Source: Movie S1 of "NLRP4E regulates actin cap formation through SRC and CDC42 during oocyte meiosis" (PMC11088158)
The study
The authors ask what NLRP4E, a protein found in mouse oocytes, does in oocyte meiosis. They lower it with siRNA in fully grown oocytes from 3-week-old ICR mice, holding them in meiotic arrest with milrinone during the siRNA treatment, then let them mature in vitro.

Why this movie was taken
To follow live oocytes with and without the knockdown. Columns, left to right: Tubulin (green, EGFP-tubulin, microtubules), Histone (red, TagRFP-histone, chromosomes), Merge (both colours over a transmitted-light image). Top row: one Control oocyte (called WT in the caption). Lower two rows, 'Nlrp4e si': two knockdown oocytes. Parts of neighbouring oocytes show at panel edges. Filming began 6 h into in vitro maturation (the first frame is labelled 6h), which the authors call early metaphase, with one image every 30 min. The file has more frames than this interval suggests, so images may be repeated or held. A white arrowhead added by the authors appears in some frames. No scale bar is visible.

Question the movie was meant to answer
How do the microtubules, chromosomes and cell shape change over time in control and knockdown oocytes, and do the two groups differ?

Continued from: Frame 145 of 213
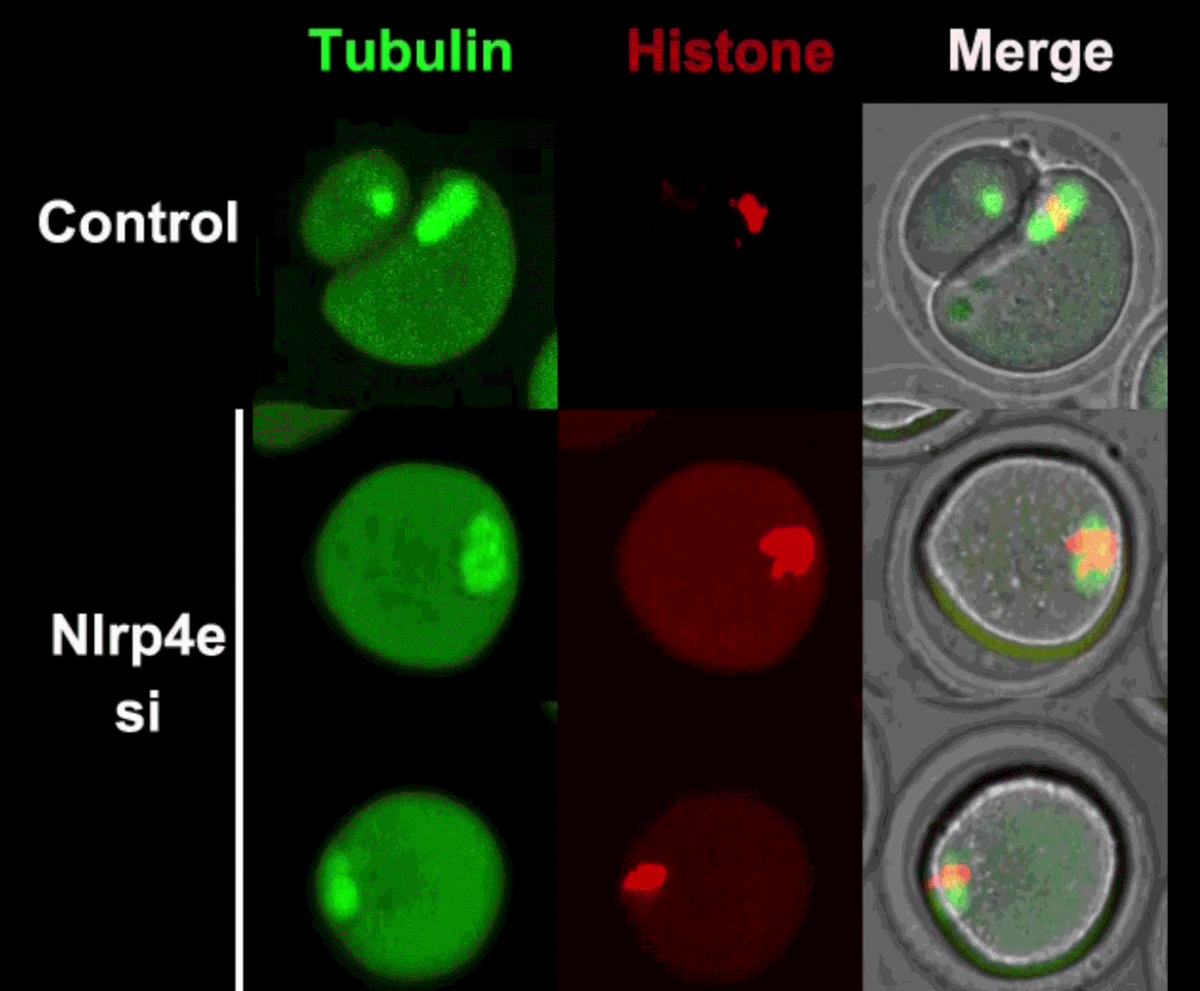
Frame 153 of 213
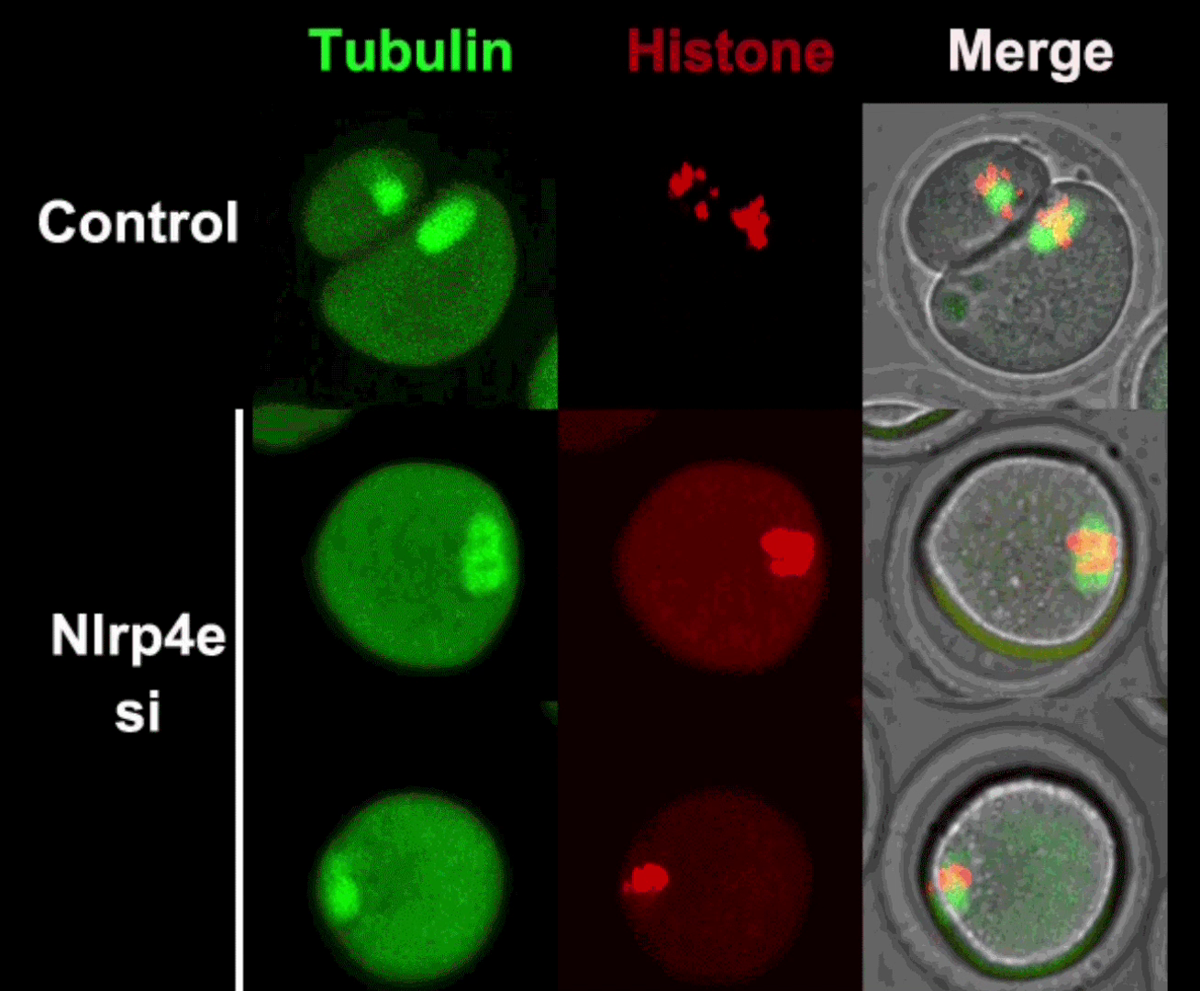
The control's very large polar body still holds condensed chromosomes and organises microtubules around them. In one imaging step, probably to 15.5 h, several separate histone-positive pieces come into view there, and its tubulin spot enlarges into a small, flared mass. The earlier histone fading was therefore mostly focus or movement, not chromatin loss. Having inherited so much cytoplasm, this polar body probably shares the oocyte's CDK1-driven meiosis II state and is attempting its own spindle, though its scattered chromosomes show no plate.

In the larger lobe, the oocyte's spindle becomes slightly shorter and broader. The small outlying piece is no longer separate, so it may have joined the cluster, but the chromosomes remain ragged and metaphase II alignment is unproven.

Both knockdown oocytes still lack anaphase or a furrow. The first's chromosome mass becomes blockier over a spindle that keeps its size and place; the second's becomes more compact with a small projection, through rearrangement or tilt.

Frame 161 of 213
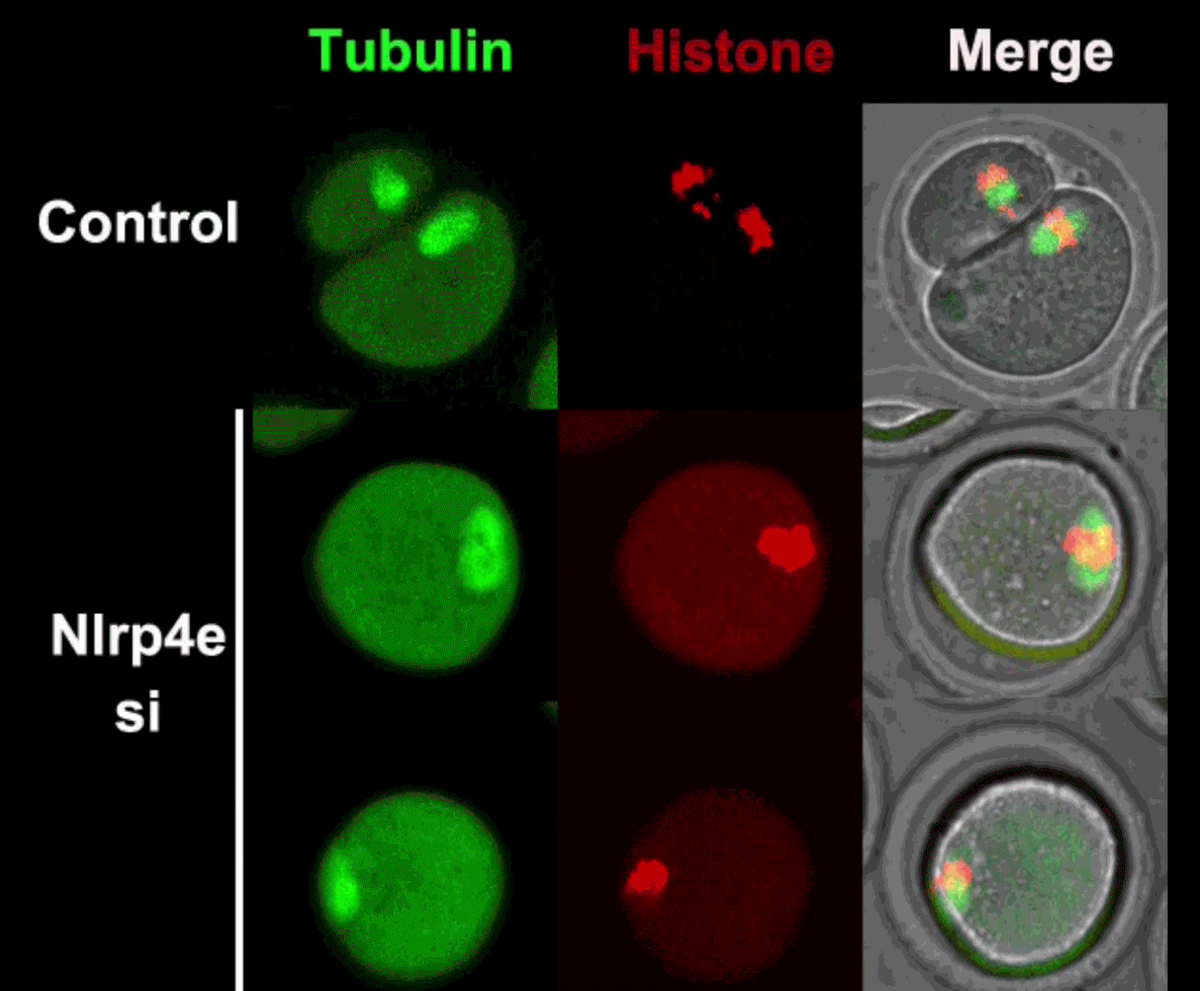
The control oocyte is aligning its chromosomes for metaphase II. In one imaging step, to 16 h, the ragged cluster in its larger lobe narrows into a band across the middle of the barrel, roughly at right angles to the spindle axis, with microtubules on both sides. Sister kinetochores are probably gaining balanced attachments to opposite poles, which strengthens the earlier tentative reading of metaphase II, though the plate's edges remain uneven. The very large polar body gathers most of its chromosomes into one cluster, with smaller pieces on the other side of its microtubule mass, so it still lacks a plate.

The first knockdown oocyte's spindle becomes a smoother, longer oval along the cortex, its thick chromosome mass across the middle. It can evidently still organise bipolar microtubules, yet no homologs separate, about 6 h after the control's anaphase. The second's chromosome projection is gone, through retraction or tilt, and its microtubules flatten along the cortex. Persistent metaphase I remains the simplest reading for both.

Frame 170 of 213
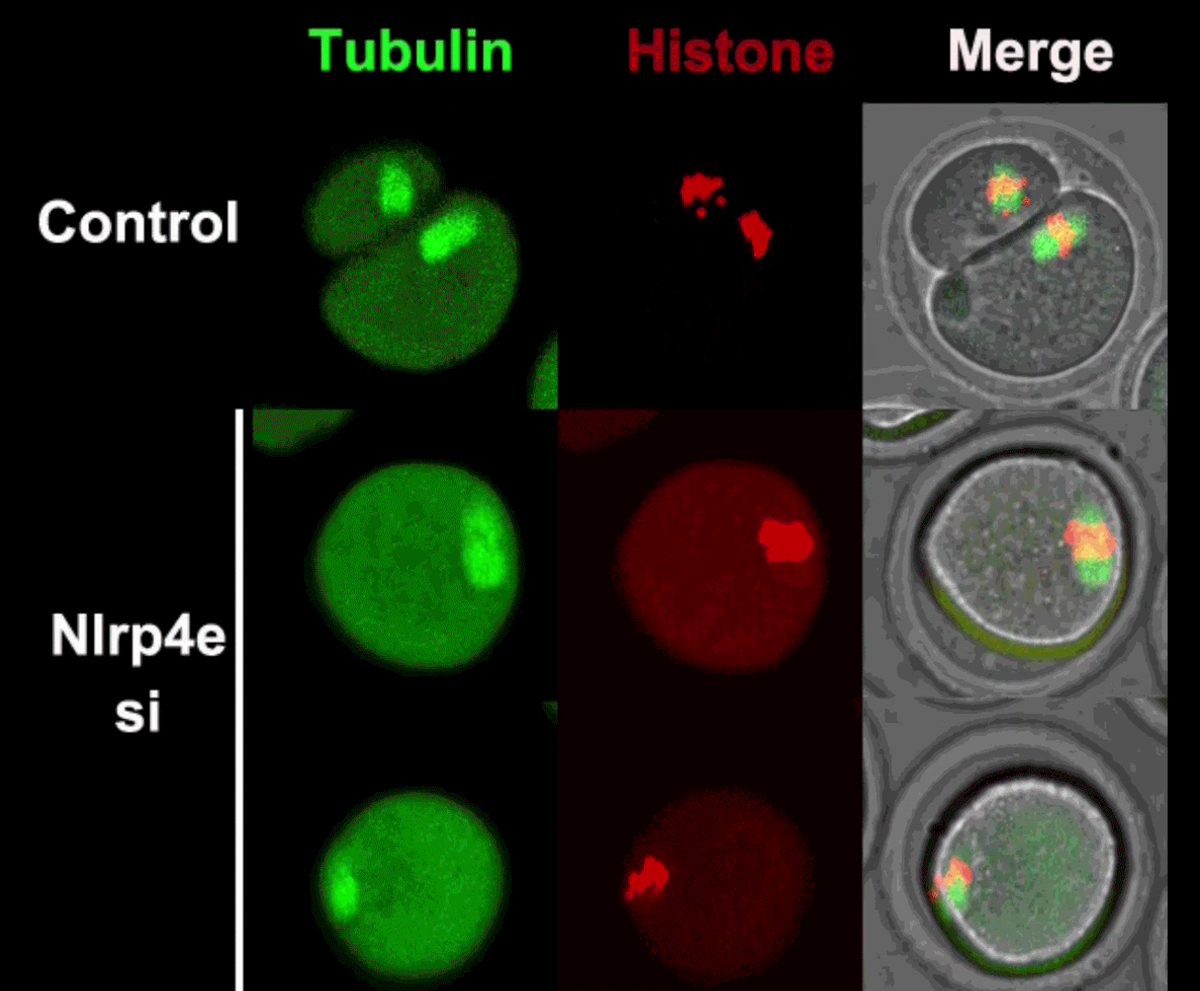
The control's very large polar body has organised its microtubules into a short, blocky spindle in one imaging step, probably to 16.5 h. Most of its chromosomes now cross the spindle's middle with microtubules on both sides, while two small pieces remain outside. This strengthens the earlier guess that it shares the oocyte's meiosis II state, since it probably inherited enough cytoplasm to build a spindle of its own, though alignment is incomplete. In the larger lobe, the oocyte keeps its barrel and narrows its chromosomes into a more compact plate, as expected if it is settling into metaphase II arrest.

The first knockdown oocyte's spindle becomes straighter and more rectangular, with the chromosomes still a thick block across it. The second's chromosome mass becomes looser, with a small projection or separate piece at the cortex, through weaker alignment or tilt. Neither separates homologs or furrows, so bipolar assembly in the first still does not lead to anaphase.

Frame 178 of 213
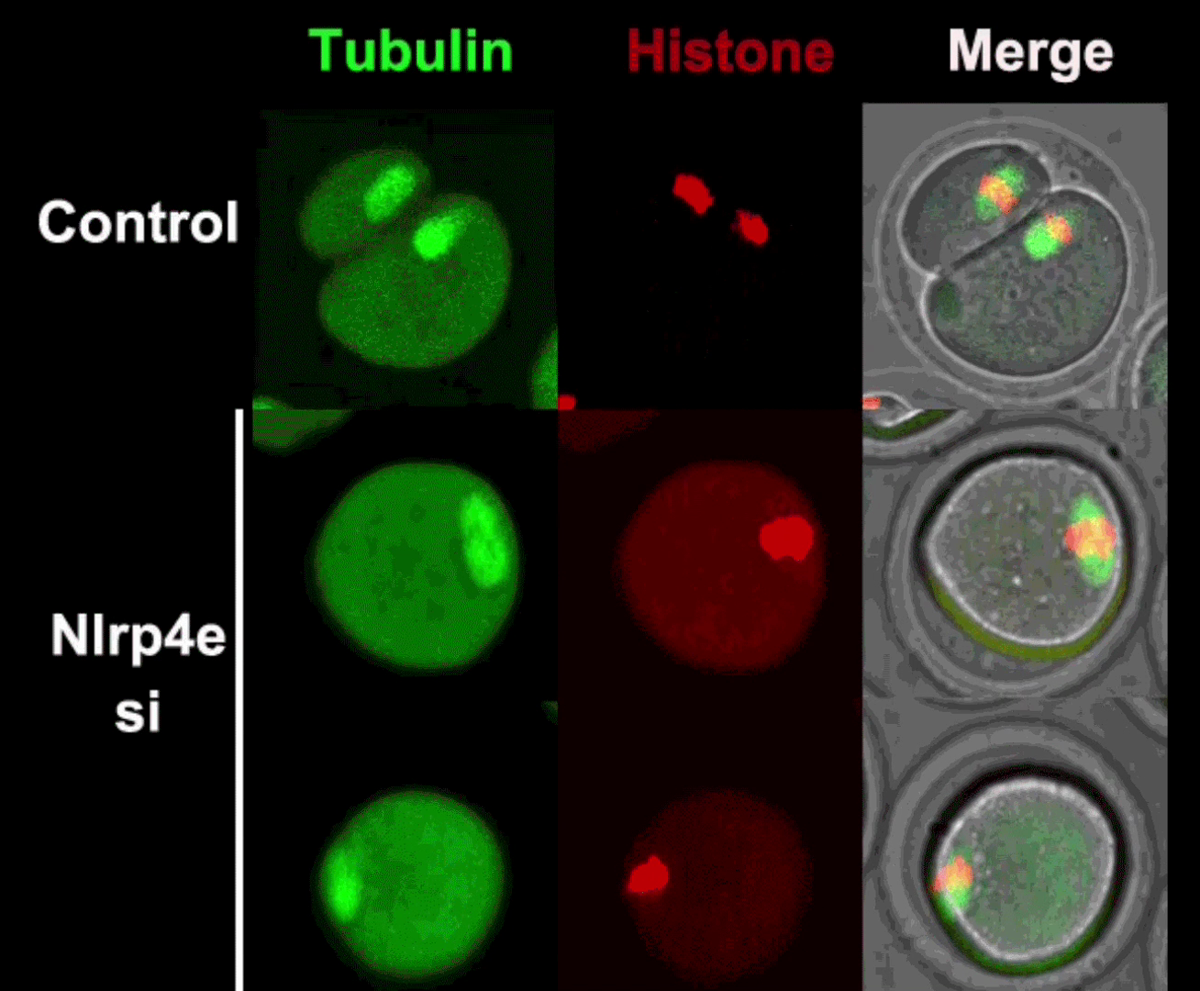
The control's very large polar body has aligned its chromosomes in two imaging steps, through 17 h to probably 17.5 h. Its outlying pieces first merge with the main cluster, and the cluster then tightens into a compact plate at right angles to a now elongated spindle. This strongly supports the inference that it inherited enough cytoplasm to run a metaphase II programme of its own. The oocyte's chromosomes in the larger lobe spread into a star shape at 17 h before compacting again, while one spindle half becomes brighter and the other fainter. The spindle has probably tilted or gone partly out of focus, so my reading of it settling into arrest was premature.

The first knockdown oocyte's spindle tapers toward its poles and tilts slightly, yet its chromosomes remain a thick, rounded block. The second gathers its chromosome projection into a compact mass while its microtubules lengthen along the cortex. Continued remodelling without homolog separation, about 7.5 h after the control's anaphase, still favours persistent metaphase I.

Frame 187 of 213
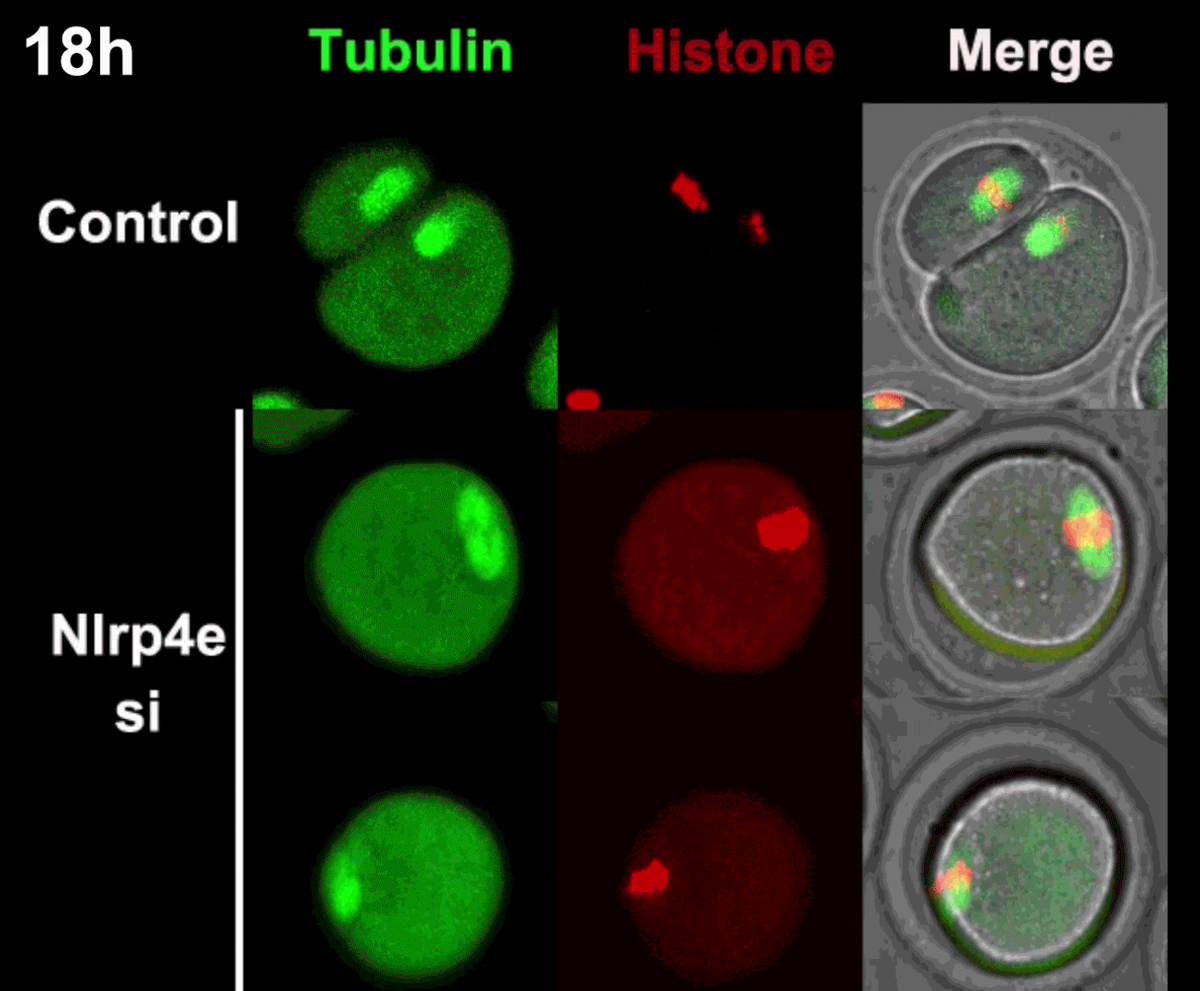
The control's two cells both keep a bipolar meiosis II spindle over one imaging step to 18 h, with no sign of sister chromatid separation, as expected of metaphase II arrest. Mouse eggs normally hold here because Emi2 restrains the APC/C until fertilisation, and the very large polar body has probably inherited that arrest too. Its plate narrows across an elongated spindle. The oocyte's chromosomes shrink to a thin, broken line beside one bright spindle half, while the other half stays faint. Chromosomes would not be lost this way, so tilt or focus is likely, which supports my earlier caution about that spindle.

The first knockdown oocyte's spindle tilts slightly and narrows at its middle, where the chromosomes still form a thick block with microtubules on both sides. The second barely changes, with a compact, uneven mass against cortical microtubules. About 8 h after the control's anaphase, neither has separated homologs or furrowed, which looks increasingly like metaphase I arrest rather than a short delay.

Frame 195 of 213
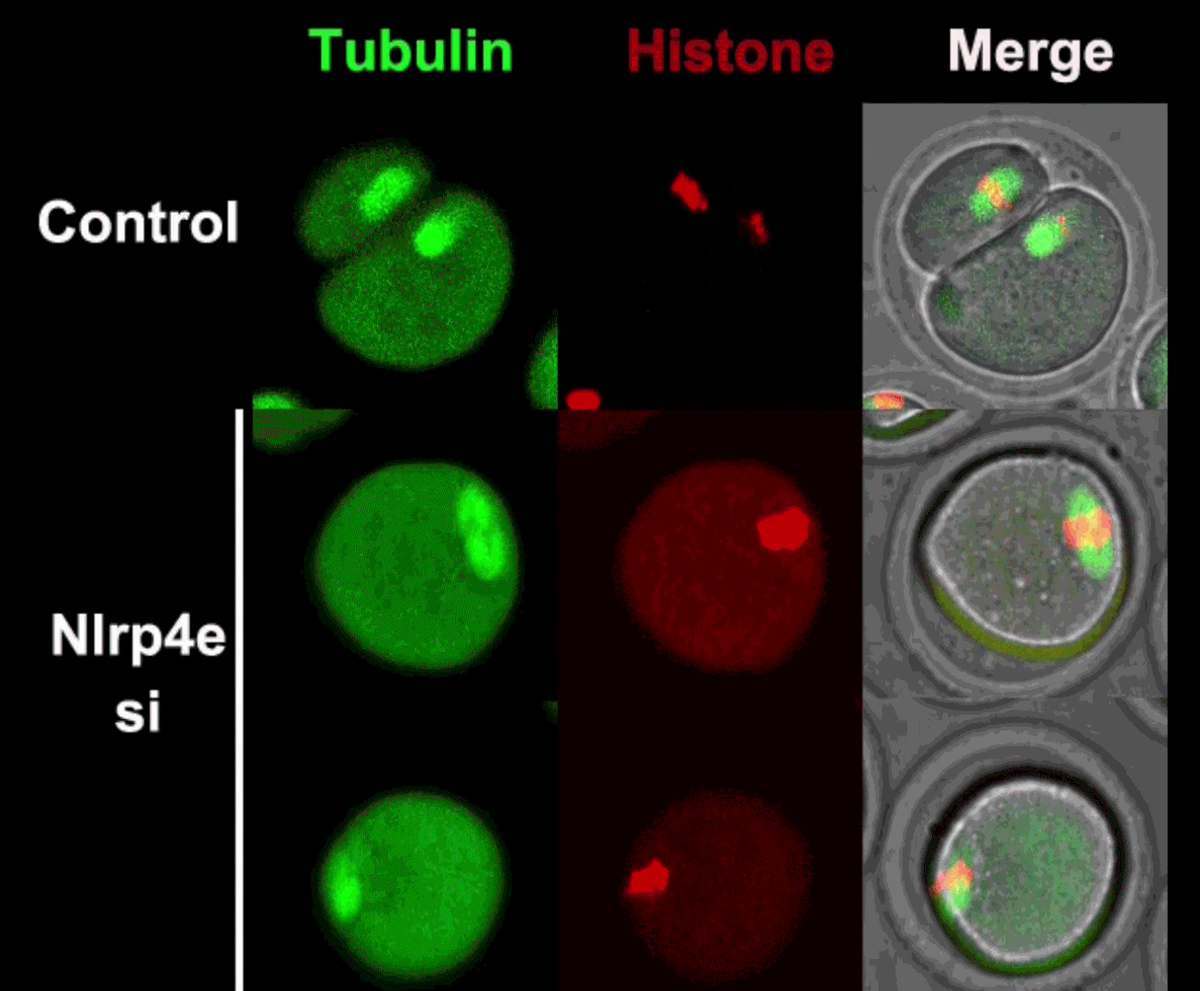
No oocyte visibly changes: the 18 h mark goes off over what is evidently one held image, so this stretch probably adds no biological time and does not lengthen either arrest. The control oocyte and its very large polar body still each hold condensed chromosomes on a meiosis II spindle, but this stillness is not independent evidence of metaphase II arrest.

Both knockdown oocytes remain single cells with one chromosome mass on cortical microtubules and no furrow. Mouse oocytes in culture usually finish meiosis I well before 18 h, so ordinary slowness is now a weak explanation. The first oocyte's microtubules flank its thick chromosome block, so the failure probably lies in kinetochore attachment, checkpoint release or APC/C activation rather than in spindle building alone. General ill health after injection or imaging could also stall both cells, and one control cannot rule that out.

